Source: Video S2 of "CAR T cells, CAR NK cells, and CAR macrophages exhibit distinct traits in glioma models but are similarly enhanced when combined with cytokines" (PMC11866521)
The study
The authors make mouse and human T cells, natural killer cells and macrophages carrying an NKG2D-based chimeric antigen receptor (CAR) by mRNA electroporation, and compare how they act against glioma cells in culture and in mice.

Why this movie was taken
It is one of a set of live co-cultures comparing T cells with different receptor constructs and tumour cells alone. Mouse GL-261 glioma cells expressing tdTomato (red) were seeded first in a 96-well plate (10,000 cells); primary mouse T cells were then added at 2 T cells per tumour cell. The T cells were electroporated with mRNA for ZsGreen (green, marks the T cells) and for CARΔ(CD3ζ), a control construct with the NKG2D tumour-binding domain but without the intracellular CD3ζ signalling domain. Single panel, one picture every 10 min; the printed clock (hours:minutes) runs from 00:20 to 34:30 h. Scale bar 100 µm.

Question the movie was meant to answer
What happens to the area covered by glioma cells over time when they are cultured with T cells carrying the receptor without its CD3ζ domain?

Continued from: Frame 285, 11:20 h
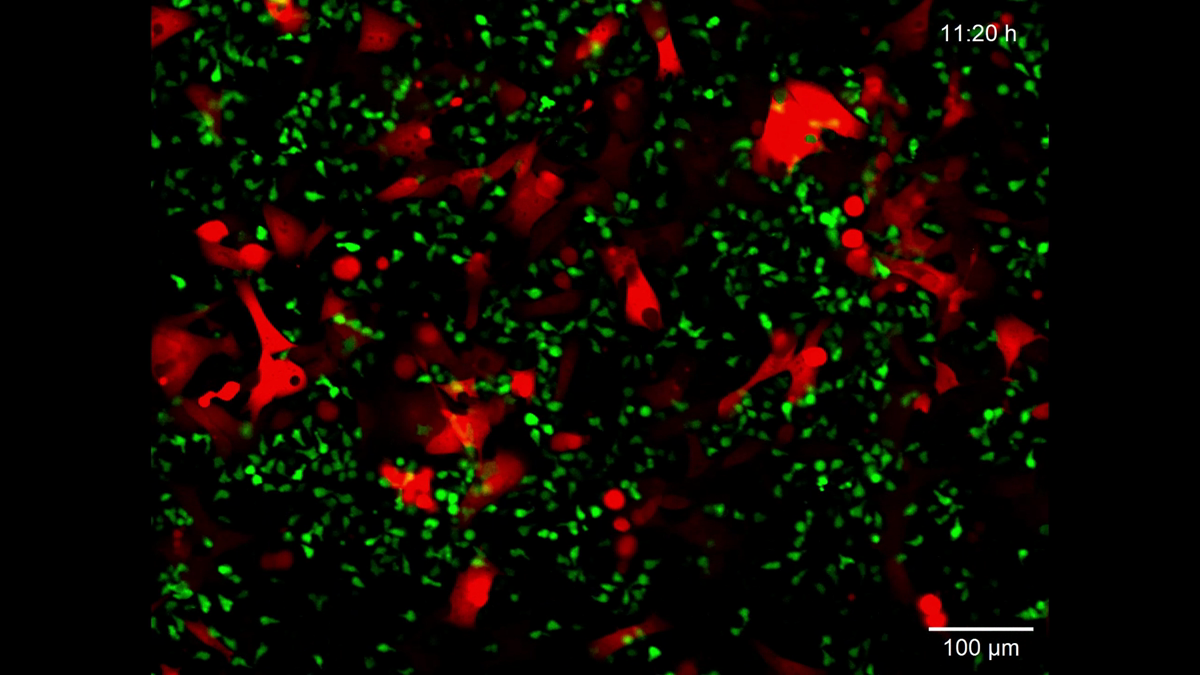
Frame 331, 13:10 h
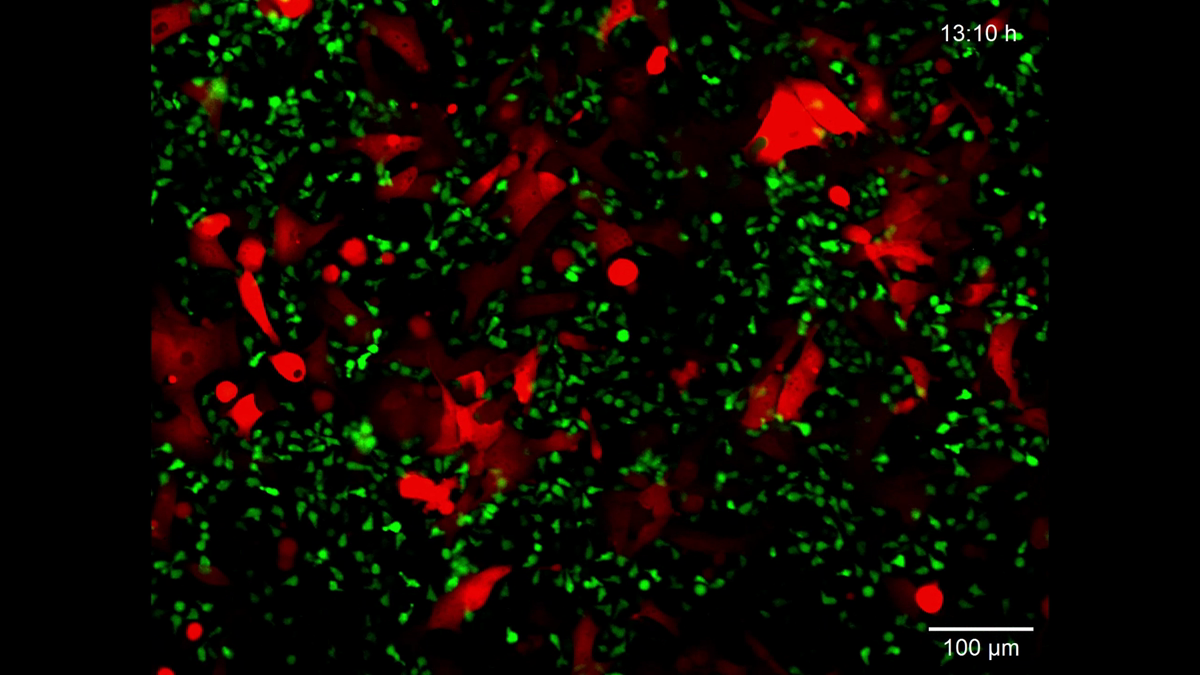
The T-cell population is growing beside glioma cells that keep rounding and re-spreading. About 730 ZsGreen-positive cells are now in view, up from roughly 445 just after settling, while each cell's footprint and ZsGreen brightness have fallen by about a third. Division, sharing a fixed stock of mRNA and protein among smaller daughters, would explain all three; some T-cell pairs are joined by a thin bridge, as in late cytokinesis, although a stretched adhesion looks the same. Migration or late settling could add cells.

At the centre, the wedge-shaped glioma cell with a dark nucleus shortened for over an hour, then became a smooth sphere between 12:50 and 13:10 and lost its dark nuclear area. With few T cells touching it, this fits mitotic entry, when nuclear envelope breakdown lets tdTomato fill the cell, though rounding could also hide the nucleus.

Of the two spheres at right, the lower re-spread; the upper became two-lobed, then oval again, so completed division is unproven. The stacked round bodies below centre flattened into a dim sheet, and the bottom cell elongated despite overlying T cells. One dim cell right of centre rounded by 12:30 and was lobed by 13:10, possibly dying. Losses remain local, and tumour coverage has reached about 23% of the field.

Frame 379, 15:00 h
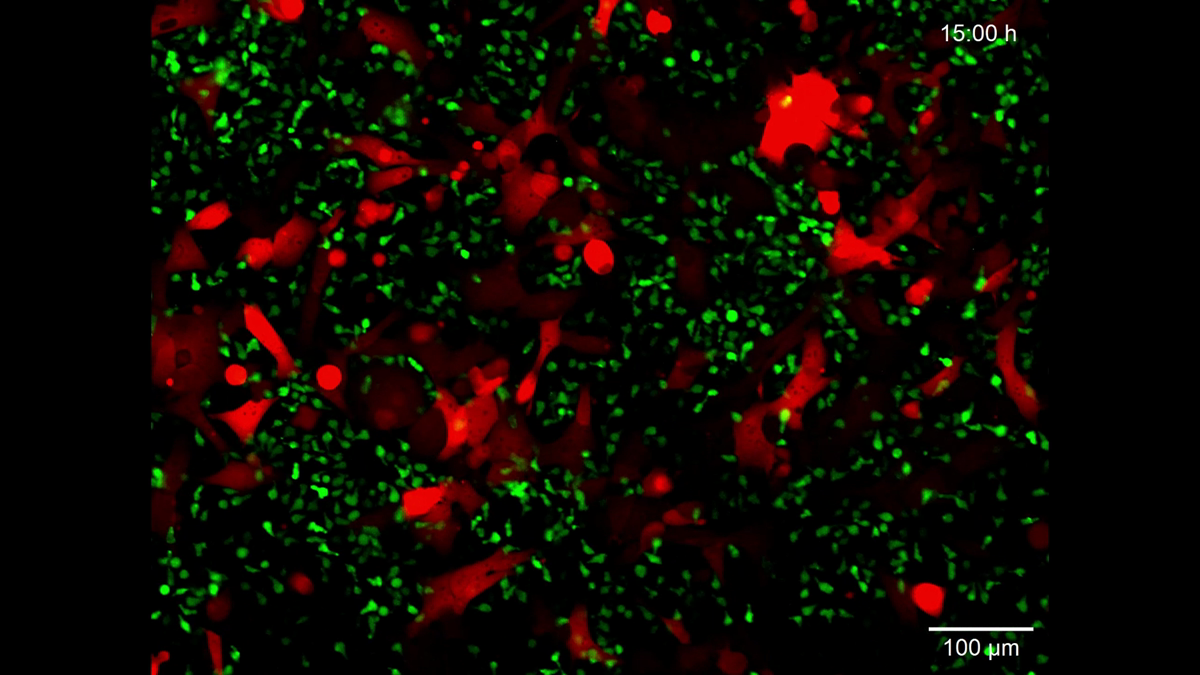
The glioma cells are splitting into a spreading majority and a few that stay rounded too long for ordinary mitosis. The central sphere has remained compact for almost two hours and is only oval, with no cleavage, so my reading of mitotic entry is now weaker; mitotic arrest, detachment or early injury fits as well. The pear-shaped cell at left became a sphere by 13:20 and is also still undivided, with few T cells against it. A third round cell, upper left, elongated after 14:20 and is now lobed, from late division or blebbing.

The large bright pair withdrew its right-hand flank from about 14:00 into a compact, scalloped mass with T-cell signal on it. That could be contact-induced injury or ordinary retraction, and it remains whole.

Elsewhere survival dominates: the bottom cell stretched into a longer, dimmer spindle, the central cell grew forked arms, and the ragged cell below it smoothed. T cells have reached about 750 in view, mostly as dispersed single cells, yet the glioma layer has grown to about 24% of the field.

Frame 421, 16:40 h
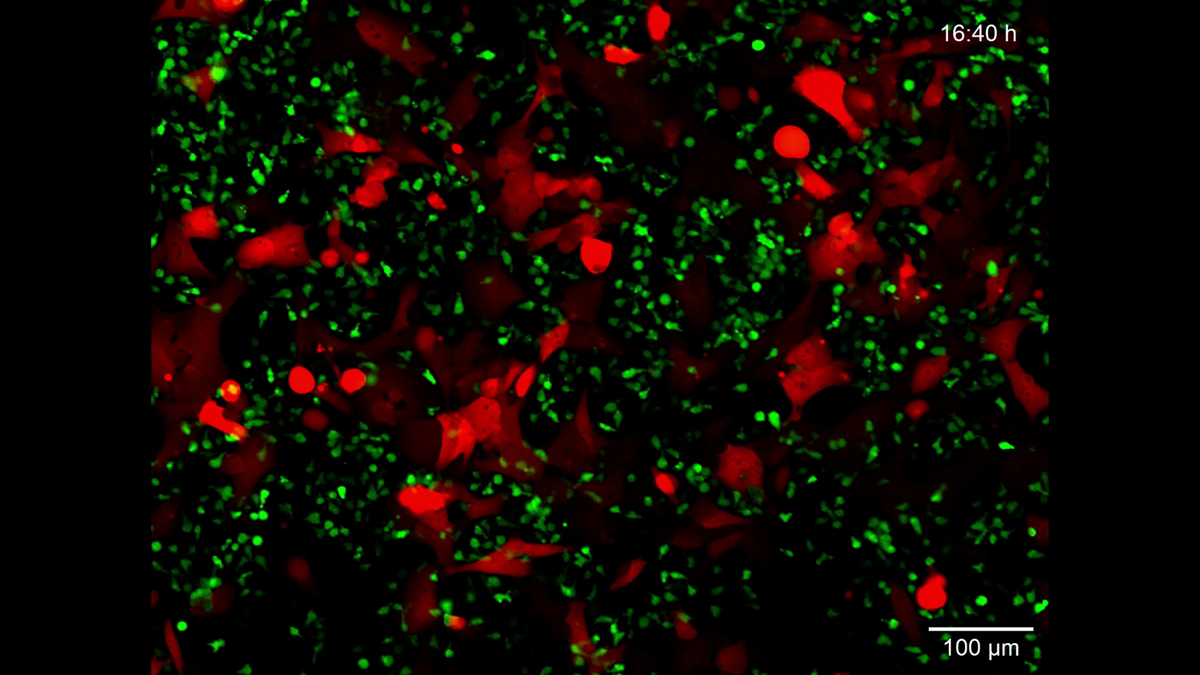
The large bright tumour mass has now resolved into two living-looking cells, which supports the earlier reading of abutting neighbours. After staying compact until 16:20, within 20 minutes it became a smooth sphere beside a tapered cell trailing a process. The sphere could be entering mitosis or losing adhesion, so the earlier scalloping was probably retraction rather than killing.

Injury is clearer at left. A long-rounded cell turned oval, then ragged by 16:00, leaving small fragments beside a round body. That fits apoptotic blebbing, although few T cells were pressed against it, so killing is unproven. Its rod-shaped neighbour spread into a triangle, then contracted and was round by 16:40. T-cell signal overlaps another round cell nearby, which is still whole.

Elsewhere, the central sphere has gained angular edges without dividing, favouring re-attachment. Right of centre, one long forked body parted into two spread cells, probably neighbours separating. T cells remain abundant, yet losses stay local, as expected without CD3ζ.

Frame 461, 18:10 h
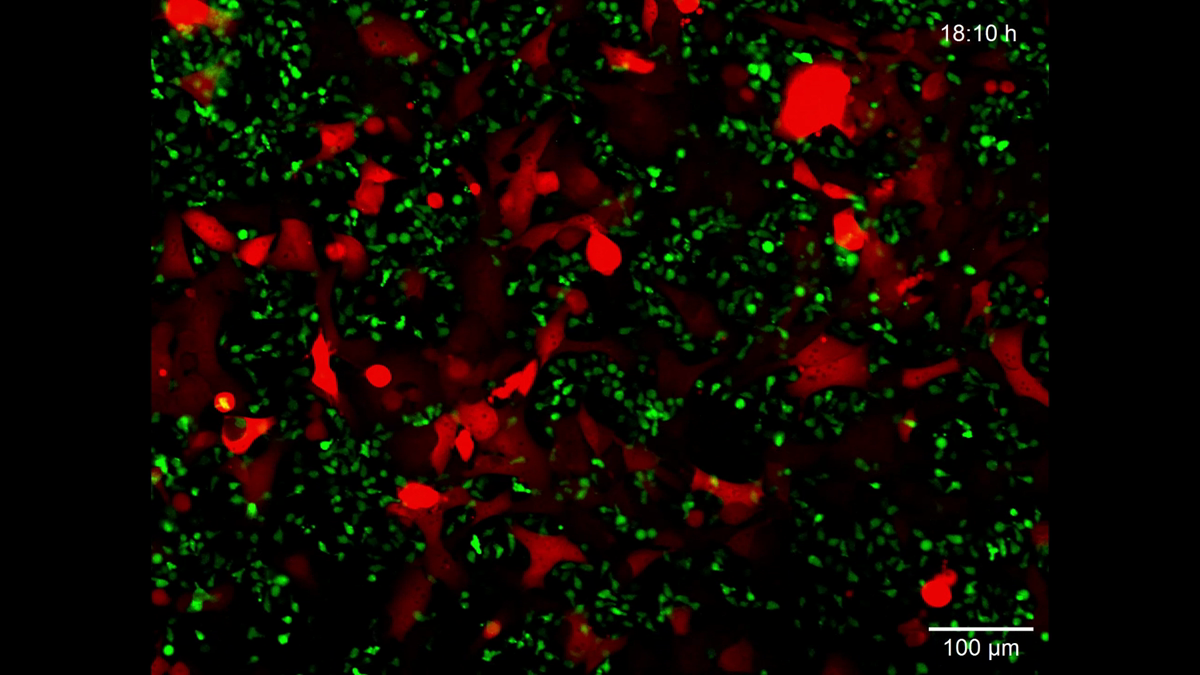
The glioma cells keep recovering from rounding, and one now gives a fairly good case for division. At the centre, a dim cell is a smooth sphere by 16:50, becomes two similar lobes by 17:20 and holds that form until about 17:50, matching mitosis. The lobes are no longer distinct at 18:00 and separate daughters are not resolved at 18:10, so the division remains unproven.

The large bright sphere behaved differently. It stayed round until 17:20 with T-cell signal on its upper edge, then grew an angular edge and rejoined its tapered neighbour within 20 minutes, forming one broad mass. It survived without visible cleavage, so temporary loss of adhesion now fits better than mitosis. At left, one of the paired round cells became two-lobed and then stretched into a spindle, while its partner remains round.

Near the right-hand T-cell groups, a broad sheet contracted into a compact body with T cells overlapping it. Early injury is possible, but it remains whole. The tumour layer now covers about 27% of the field, nearly twice its starting area, so contact without CD3ζ still causes no widespread loss.

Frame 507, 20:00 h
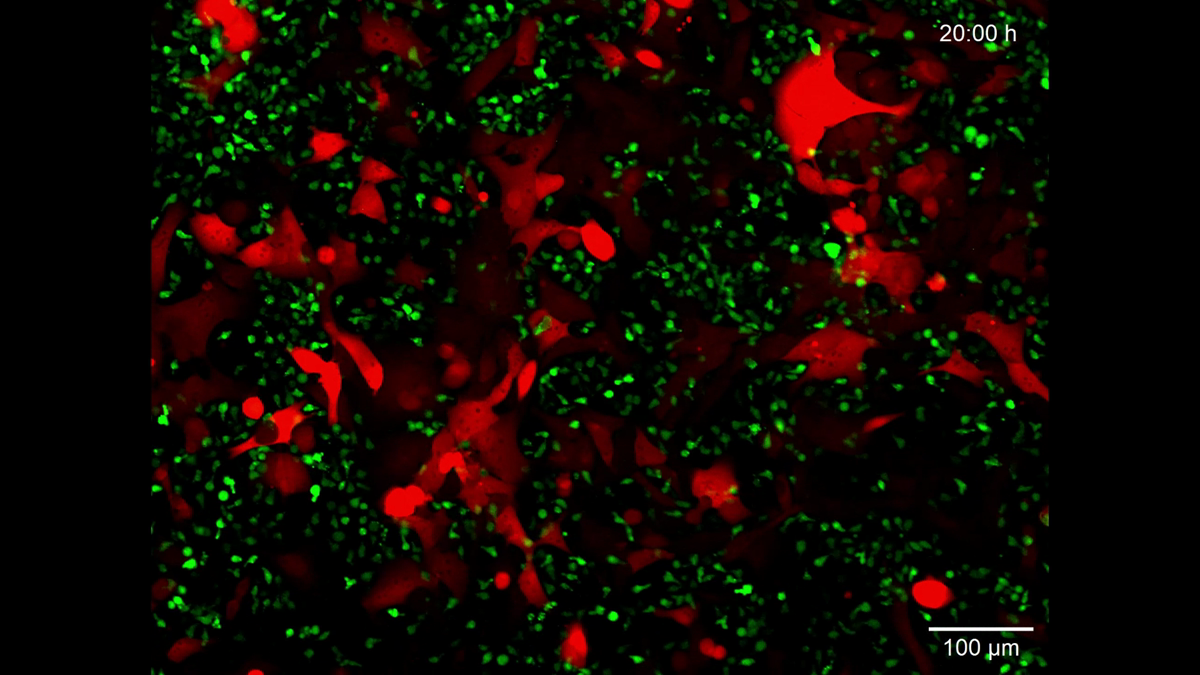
The glioma cells are rebuilding adhesions and walling off ground rather than giving way to the T cells. Spread tumour cells now border rounded clearings filled with T cells, most plainly near the centre, while few T cells lie on the tumour sheets themselves. T cells avoided the tumour to a similar degree earlier, so the clearings probably reflect tumour cells joining up around bare ground more than a new T-cell response.

The large bright mass spread from a compact block into a three-pointed sheet and drew out a long process after about 19:00. Its edges curve inward between the points, as contractile cells' edges do between firm anchor sites. At left, the long-rounded partner stayed spherical until 19:00, became a teardrop by 19:20 and is now a spindle, again without visible division.

Near the right-hand T-cell groups, the compact body I flagged for early injury lengthened, and tumour cell area around it broadened into a sheet. This favours recovery. T-cell contact is often brief: ZsGreen overlap left one round cell by 18:30, and that cell is still whole. Below centre, a forked cell narrowed under a bright T cell into thin, joined pieces, through retraction or local injury. Tumour coverage has about doubled since the start, to 29% of the field.

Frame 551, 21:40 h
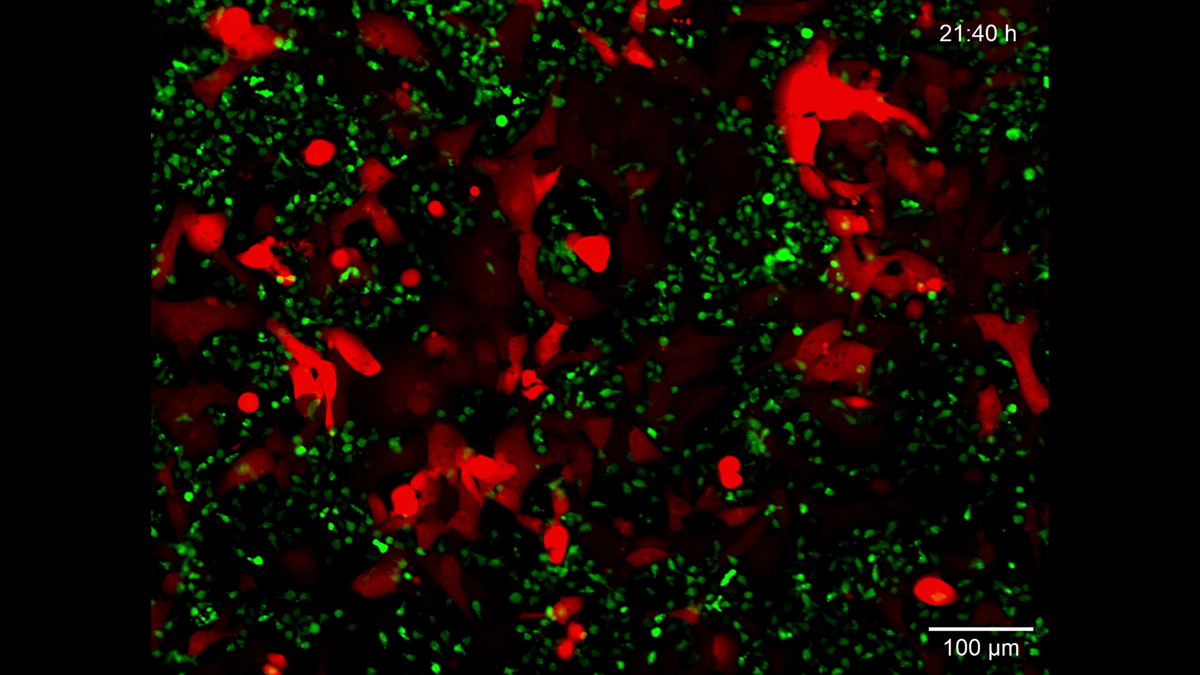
The glioma cells are rounding and crawling among the T cells, while a few break up. Right of centre, a spread cell overlapped by T-cell signal narrowed by 20:50, was a smooth sphere by 21:10 and is now two-lobed, a good match for mitosis. A spindle near the centre also rounded by 21:10 and now shows two angular bodies, probably daughters starting to spread, though fragmentation is possible.

In the central group, a broad sheet pulled into a compact oval by 20:30, leaving bare ground behind, then grew arms again, as after release of rear adhesions. At left, a cell with a dark nucleus withdrew its trailing process and crawled roughly 50 µm to join the forked cell.

Injury looks likelier in two cells: the bottom one rounded by 20:30 and was in lumps by 21:10, and a wedge-shaped cell at left shed a trail of fragments. T-cell signal overlaps parts of both, so endogenous killing is possible, but so is background death. The tumour layer nonetheless holds its gain, at about 30% of the field or twice the starting area, while T-cell number has levelled off near 790.

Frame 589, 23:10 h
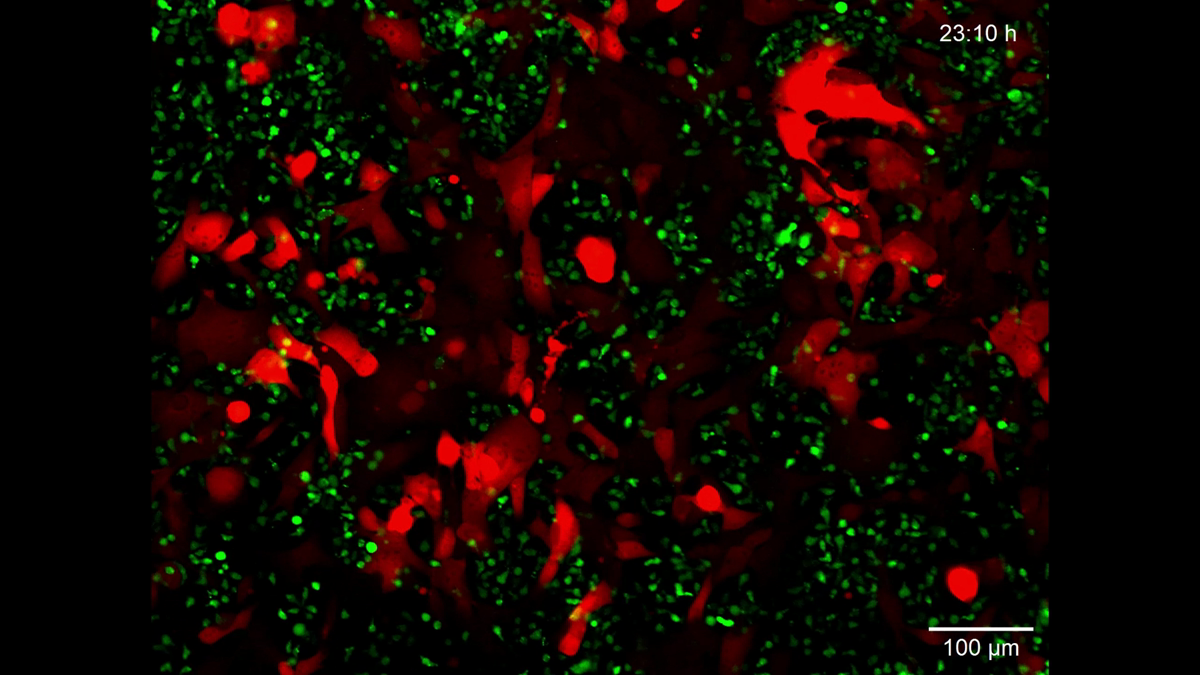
The glioma cells are mostly outlasting T-cell contact, and two that I thought injured have recovered. The lumpy bottom cell re-spread into a rod by 22:40, still partly overlapped by ZsGreen. The fragment-shedding wedge at left became two angular bodies, either daughters or separating neighbours, so its shed pieces were not proof of death. The two-lobed cell right of centre returned to a single sphere, so my mitosis reading is also weaker.

A better candidate for division lies at left, where one round cell gave way to two similar spheres between 22:10 and 22:20. By 23:10 one was ragged with T-cell signal on it, so fragmentation or two neighbours remain possible.

Two cells look damaged. A dimmer round neighbour became a twisted remnant within about 20 minutes, and the elongated cell near the centre shortened and pulled out a beaded tail, becoming a ragged string with few T cells touching it. Apoptosis is possible, but a cell that snaps back off its adhesions can also bead along its retracting tail. Tumour coverage still climbed, to about 32% of the field.

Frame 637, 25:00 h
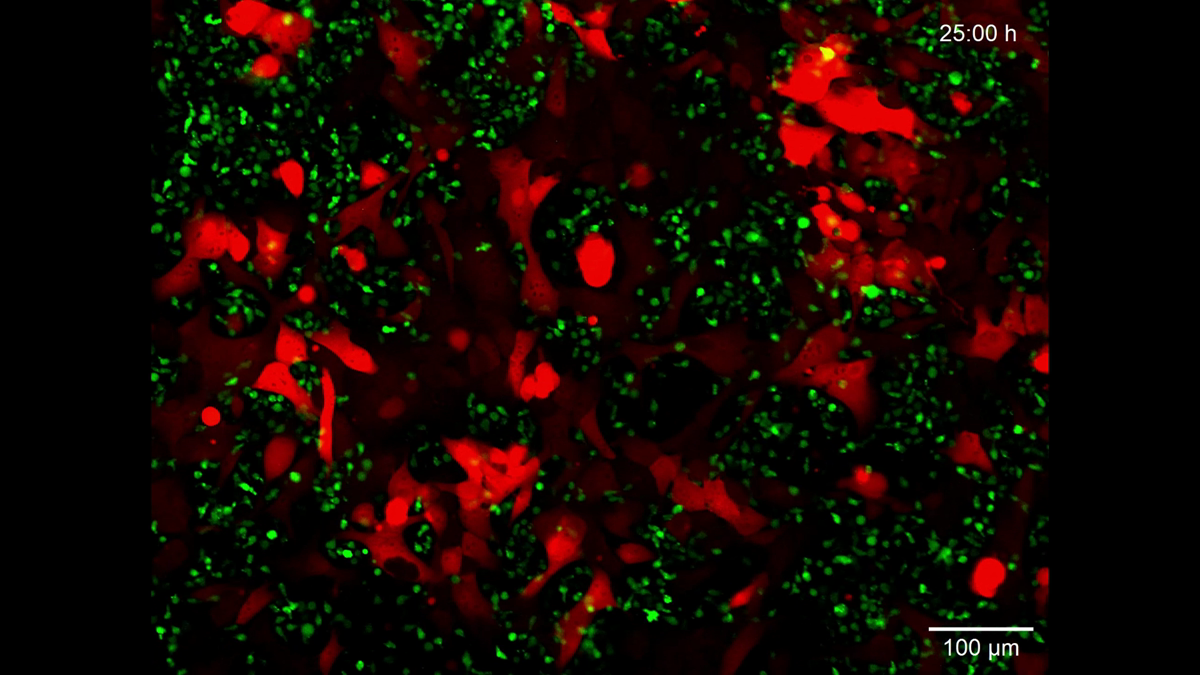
The glioma cells are still cycling and re-spreading around the T cells. The best division candidate is below and left of centre: a cell already round by 23:30 stayed smooth to about 23:50, elongated at 24:00, was two-lobed by 24:10, then flattened into the neighbouring group after 24:20. The broad sheet beside it contracted into a compact bright body within about 20 minutes, and that group is now a patch of angular, attached cells. The crowded bodies hide individual daughters.

The beaded string near the centre drew its pieces together beside two small round neighbours by 23:50. The cluster grew angular tips by 24:10-24:20 and has since smoothed into compact lobes. Apoptotic bodies would not be expected to fuse and smooth, so retraction with beading now fits better than death.

The large bright mass has parted into at least three blocks, one under strong ZsGreen overlap. Separating neighbours or local injury could explain that. The sphere right of centre flattened out, so it survived.

Right of centre, dim glioma cells pulled back and opened a gap roughly 100 µm wide that holds very few T cells, so T-cell attack is an unlikely cause. Losses stay local, and tumour coverage has reached about 34% of the field.

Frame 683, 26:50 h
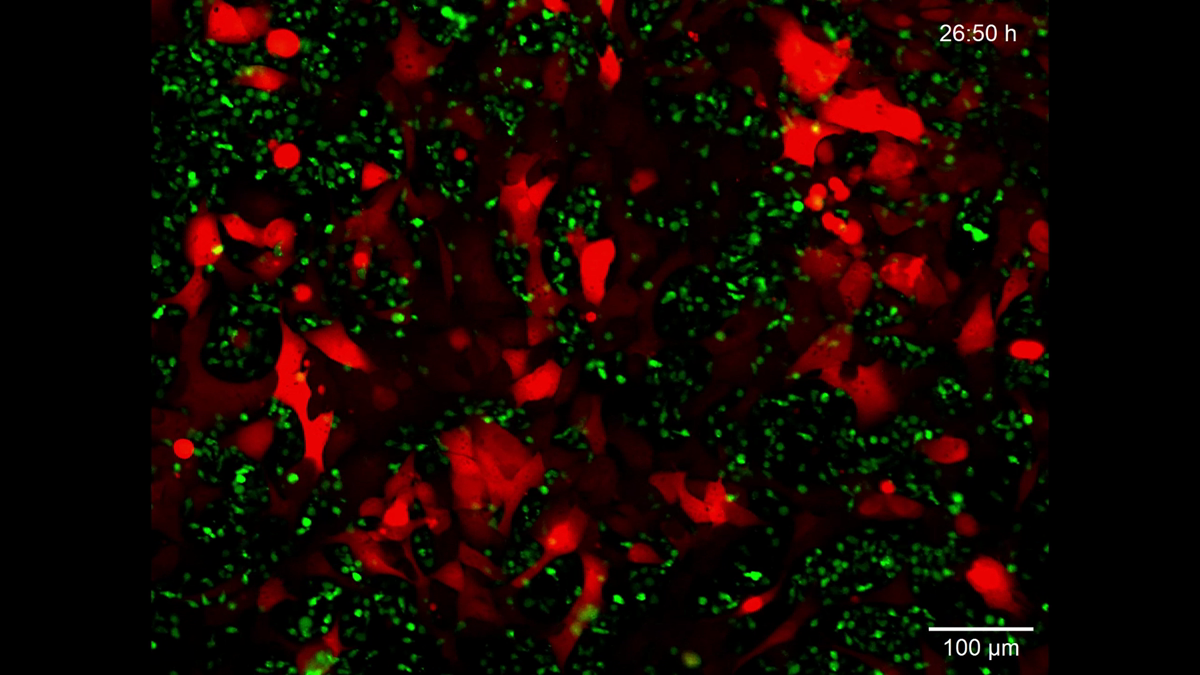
The glioma cells are regaining their grip on the substrate. The cluster near the centre that had collapsed into a beaded string smoothed into a round body by about 25:40, grew a pointed edge by 26:20 and is now a flattened, angular cell, so beading was a reversible retraction rather than apoptosis. The bright oval above it stayed smooth until 26:10, then drew out into a wedge without visible cleavage. The patch below and left of centre flattened into a broader, dimmer sheet, and the round cell at lower right became angular.

Division remains plausible at the right edge, where an oval cell lengthened and is now two-lobed. At upper left, a pear-shaped cell has been spherical since about 25:40, its fate open.

Below the large bright blocks, a ragged cell has become a set of small spheres. That fits apoptotic fragmentation, but recovery elsewhere makes this tentative. T cells entered the previously empty gap by 25:40, probably by crawling. The tumour layer keeps expanding, to about 36% of the field, as expected without CD3ζ.

